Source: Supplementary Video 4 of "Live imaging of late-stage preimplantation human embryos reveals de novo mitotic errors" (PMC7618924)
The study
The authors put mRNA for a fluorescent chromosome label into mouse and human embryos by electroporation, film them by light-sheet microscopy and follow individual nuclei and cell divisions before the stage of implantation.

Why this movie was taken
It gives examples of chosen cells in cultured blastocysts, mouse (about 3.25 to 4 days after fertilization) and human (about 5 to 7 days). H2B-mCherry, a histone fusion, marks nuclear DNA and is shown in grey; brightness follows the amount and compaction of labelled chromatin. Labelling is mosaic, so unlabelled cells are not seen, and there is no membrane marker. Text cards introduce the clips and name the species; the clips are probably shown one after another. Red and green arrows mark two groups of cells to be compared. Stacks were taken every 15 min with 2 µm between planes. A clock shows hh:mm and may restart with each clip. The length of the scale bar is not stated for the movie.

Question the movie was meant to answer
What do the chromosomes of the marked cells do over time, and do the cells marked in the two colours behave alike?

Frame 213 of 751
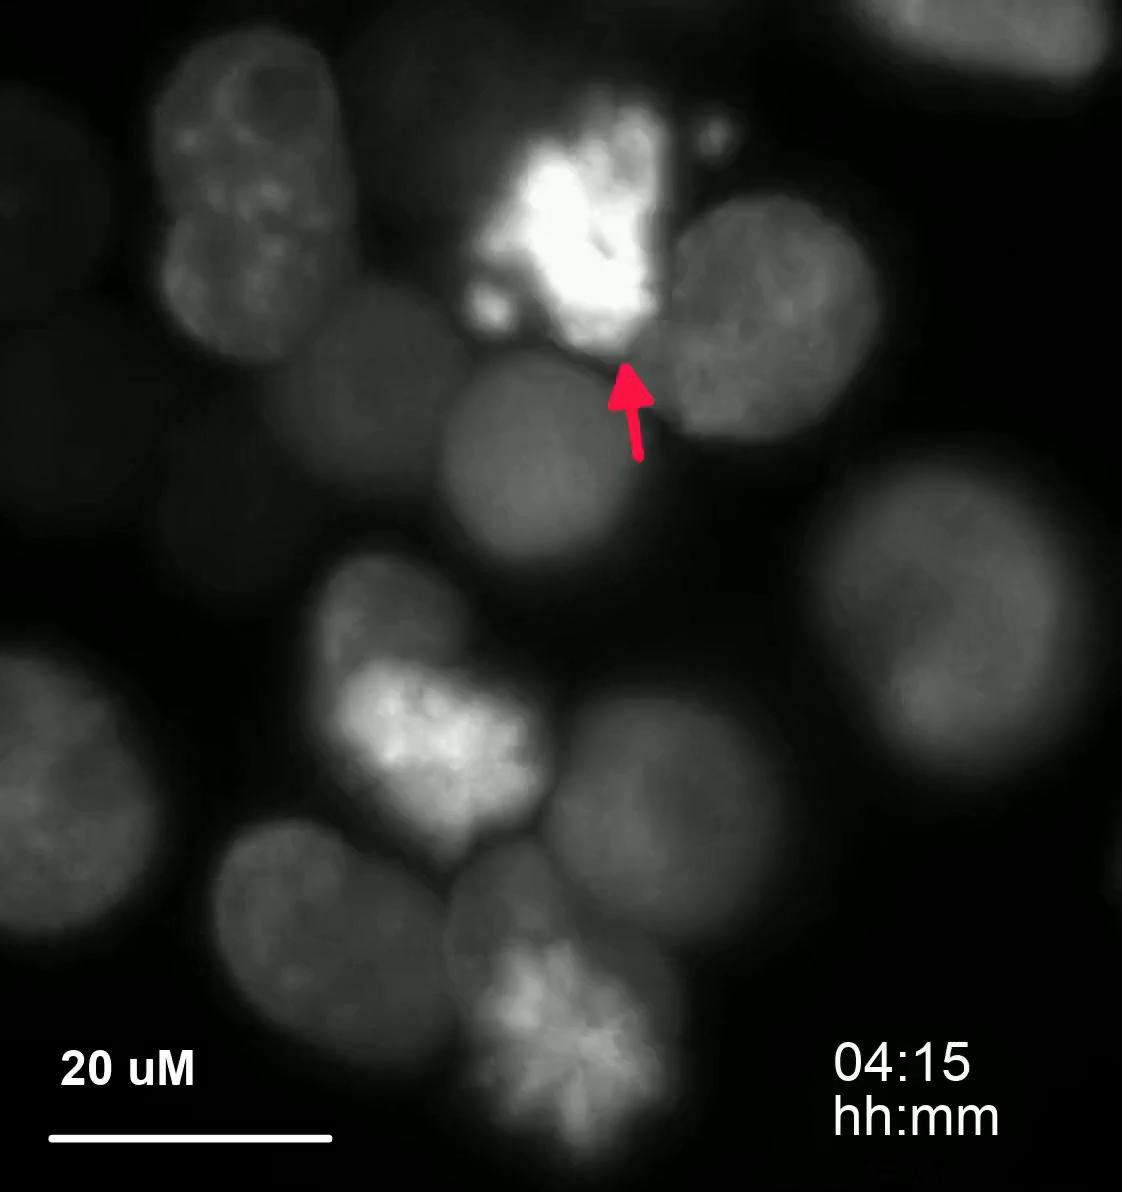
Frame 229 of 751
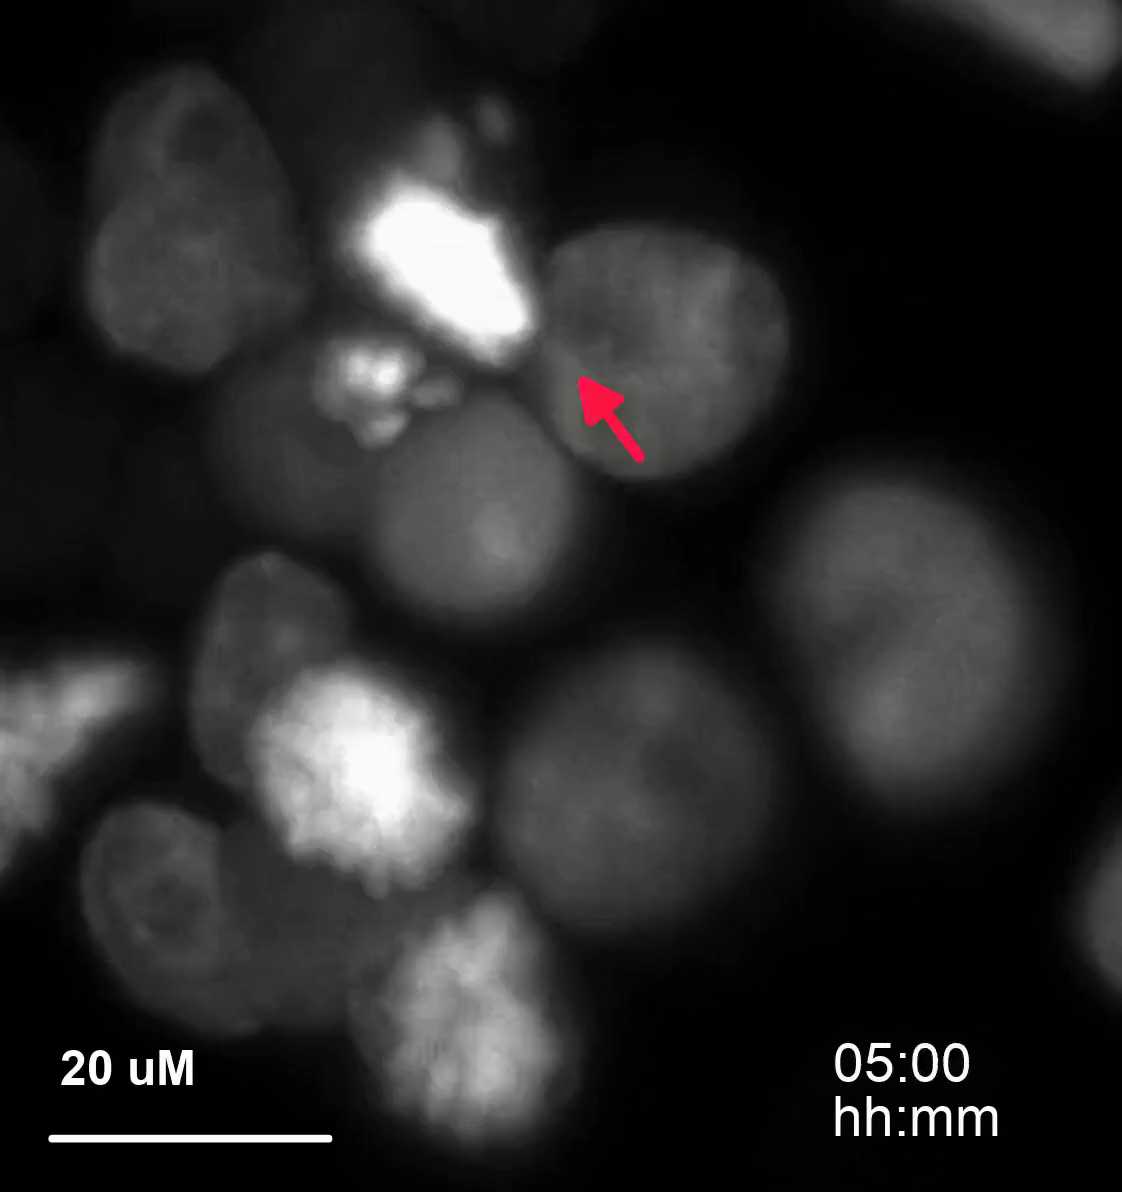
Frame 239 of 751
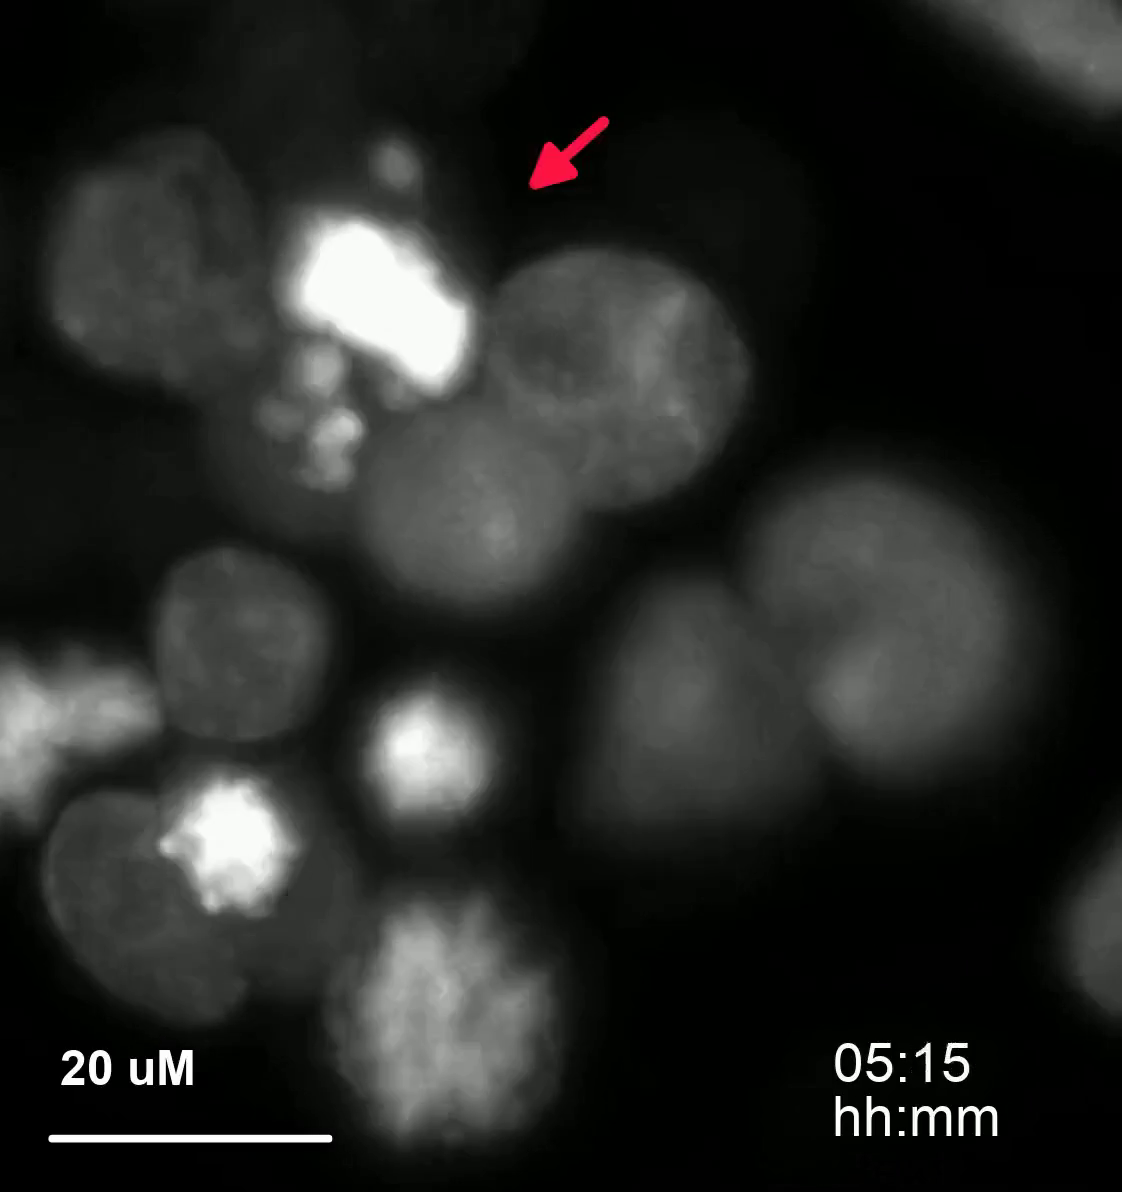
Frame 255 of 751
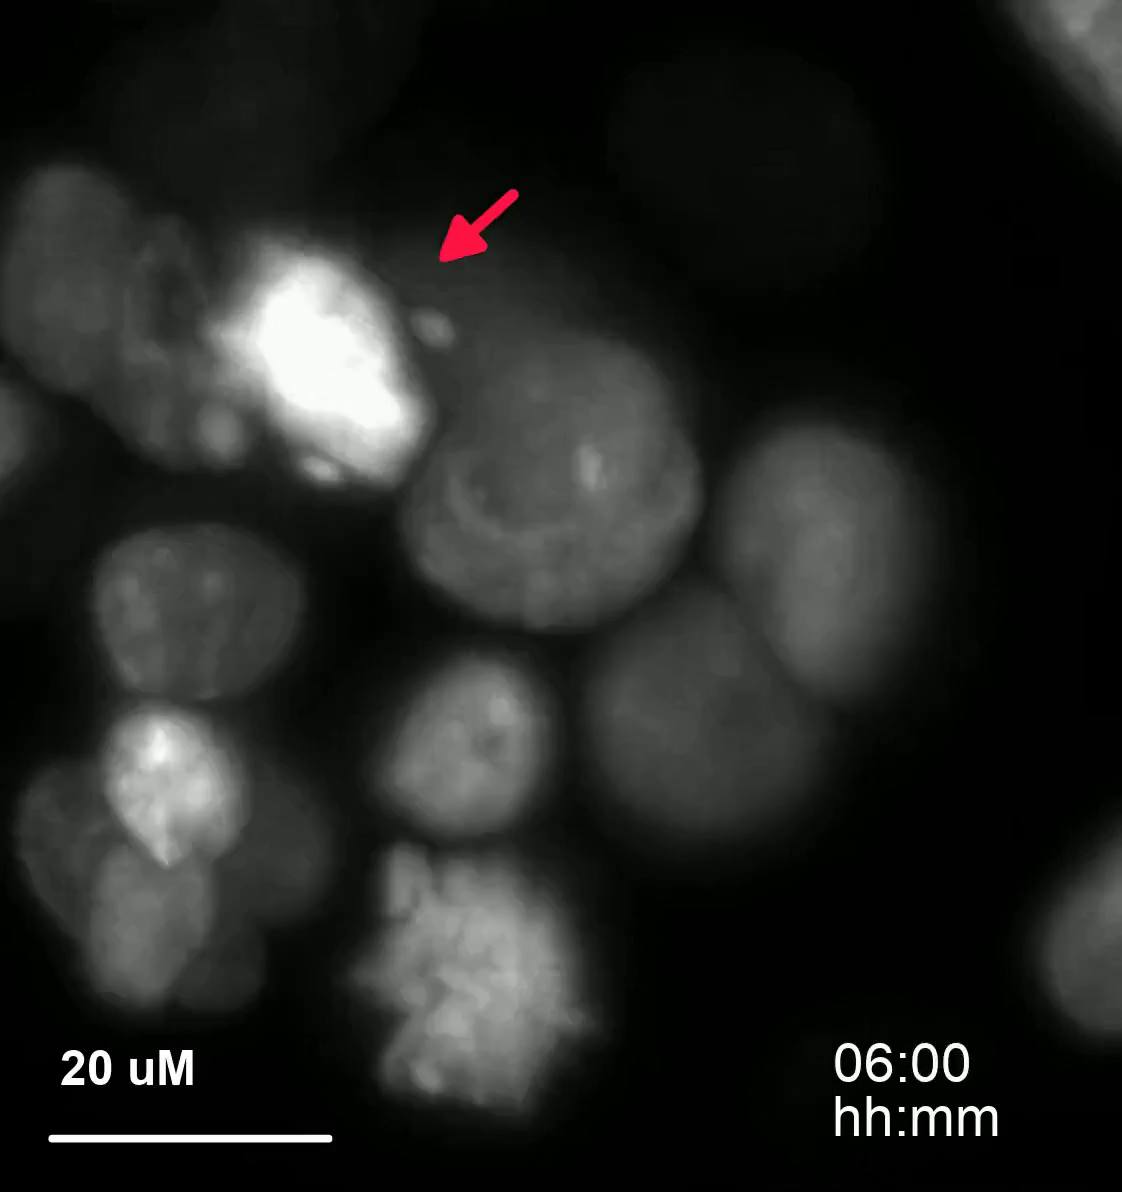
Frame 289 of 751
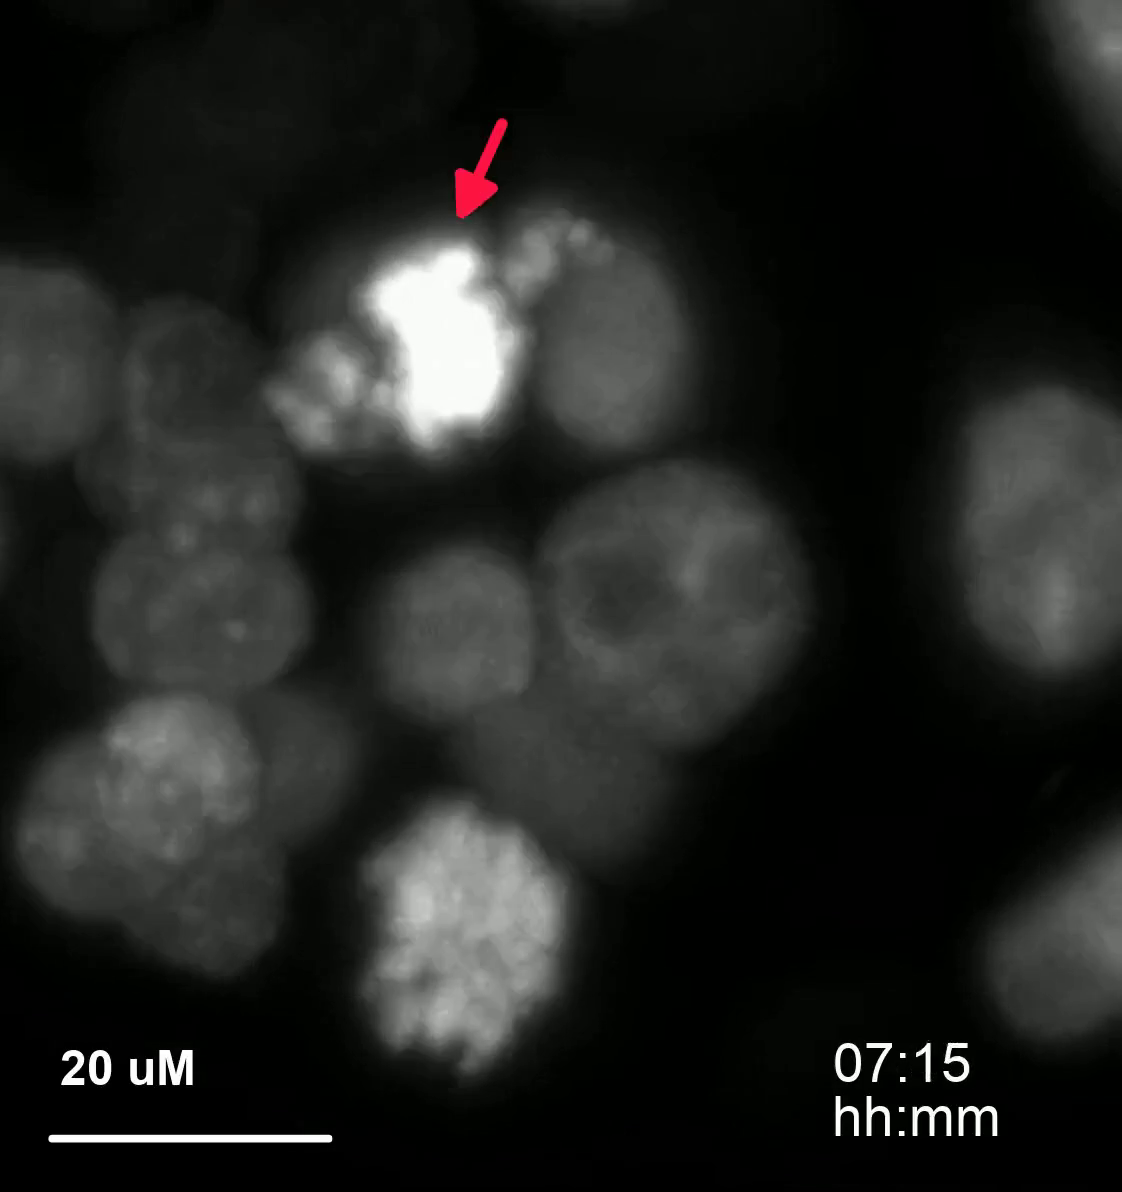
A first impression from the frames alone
Outlying chromatin accumulates on both faces of a persistent plate during the arrest. Seen: small bodies first appear beside the plate near frames 193-213, become a cluster on one face by frame 229, and form lobed groups on both faces by frame 289 while the central mass stays compact. Established: in cell lines held in metaphase, cohesion fatigue scatters single chromatids toward the poles; chromosomes that never congress would instead be polar early. Inference: the late, growing and two-sided loss after an apparently complete plate favours cohesion fatigue in a blastocyst cell. If so, the slipped cell could carry unpaired chromatids.

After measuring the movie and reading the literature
Chromosomes drift off a stalled embryo cell's plate
In two mouse embryo cells, filmed in two movies and stuck in division for about six to seven hours, a tidy chromosome plate shed pieces to both sides from about three hours on before the chromatin closed up again; this resembles the wear-and-tear loss of chromosome pairing known from cultured cells, but the films cannot show whether the pairs really came apart.

What cannot be tested comes first. To call this cohesion fatigue one must see single, unpaired sister kinetochores, and see the effect shrink when cohesin is retained. These movies label only chromatin, so the mechanism is inference.

The event itself is real. The marked mouse cell gathers its chromosomes into a compact plate and for about an hour nothing is detached. Separate bodies appear on opposite sides about three and a quarter hours after entry, and later lobed groups sit on both faces. The rise survives nine measurement settings. Three corrections: bodies are on both sides well before frame 289; the earliest fraying near 181 is seen by eye but not by strict settings; and the rise is broken by a dip at 251-267 in every setting, so bodies return or are hidden. The clock and images do not advance together.

It repeats once. In Video 1 an unmarked mouse cell makes a clean edge-on plate, sheds bodies to both sides by about three hours, disperses into many dots, and gathers into one bright nucleus with a dim neighbour mass after nearly six hours. That makes 2 clear cases in 6 long mitoses. A lower cell in the main movie is ambiguous. Three show no such shedding: a neighbour that then divides, a Video 3 mouse cell and the human slippage cell. These three had all left mitosis by about three and a quarter hours, and the neighbour may have been seen face-on at its end, so they are weak controls.

Late loss from a full plate is the course described in arrested cell lines, and the timing fits between HeLa and RPE1. In Video 1 separated dots carry roughly 0.5-1.8% of the cell's signal, nearer a chromatid than a pair, but the measurement is uncalibrated, and peak counts never exceed the forty expected of paired chromosomes. Whole chromosomes leaving a failing spindle remain the main rival. I put cohesion fatigue at about 60%.

The paper shows the marked cell as mitotic slippage and counts 3 in 255 mouse divisions; passages found do not mention scattering. Its figures were not available, and the Reporting Summary pages opened are silent. The nearest paper opened is PMC3149067. What is left as new is small: a known process, probably, in two untreated mouse embryo cells. The reader's idea that the slipped cell carries unpaired chromatids is untested, and has little consequence once all chromatin is in one nucleus.

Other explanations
1. Whole paired chromosomes leaving a failing or reorganising spindle (pole splitting, attachment loss): about 22%. For: dip and return of bodies, 21-um bar before exit, separate groups in Video 1, no peak count above 40. Against: small signal per dot, weakly. Not excluded.
2. Chromosomes polar from entry, hidden in projection: about 8%. For: strands at 97-123, overlap with a neighbour until about 147. Against: clean edge-on plates in both cells, then a many-fold rise.
3. Fragmentation or death-type breakup, perhaps after light stress: about 6%. For: several long mitoses in one field, rounded bodies. Against: the marked cell re-forms one large smooth nucleus.
4. Rotation, projection or another cell's chromatin: about 4%. For: embryo turns, neighbours overlap; at Video 1 frame 116 a neighbour is close. Against: persists over many images in two movies.

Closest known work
Nearest, opened: PMC3149067, extended metaphase in HeLa and RPE1 ends in scattering with uncoordinated cohesion loss, then exit or death. Same: full plate first, time scale, exit. Differs: imposed arrest, cell lines, unpairing shown, exit often into two or three masses.
Opened: PMC3492190, proTAME in HeLa, few then many chromosomes leave the plate; drug-induced, ends in death. PMC10965688, reversine scatters chromosomes in mouse zygotes and 2-cell embryos; drug, earlier stage. PMC3123354, checkpoint overexpression arrests one-cell mouse embryos at metaphase; passages read do not describe late scattering.
Not opened: PMC5951908 (abstract).
Left as new: late scattering in 2 untreated mouse preimplantation cells, one of them marked as slippage. No such report in the open papers searched.

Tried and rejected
My first version said 0 of 4 movies repeat; a closer look at Video 1 overturned that. DNA per body in the main movie: abandoned, plate saturated; in Video 1: suggestive only. Some 'isolated' peaks there lie on neighbouring nuclei. Centre tracking failed after frame 337. First area run crashed, redone. Local-maximum counts unusable. Two bright masses beside the lower cell at frame 309 look like another cell's anaphase and vanish at 315; not used. The lower cell is not counted as a repeat: no clear plate first, and the embryo rotates.

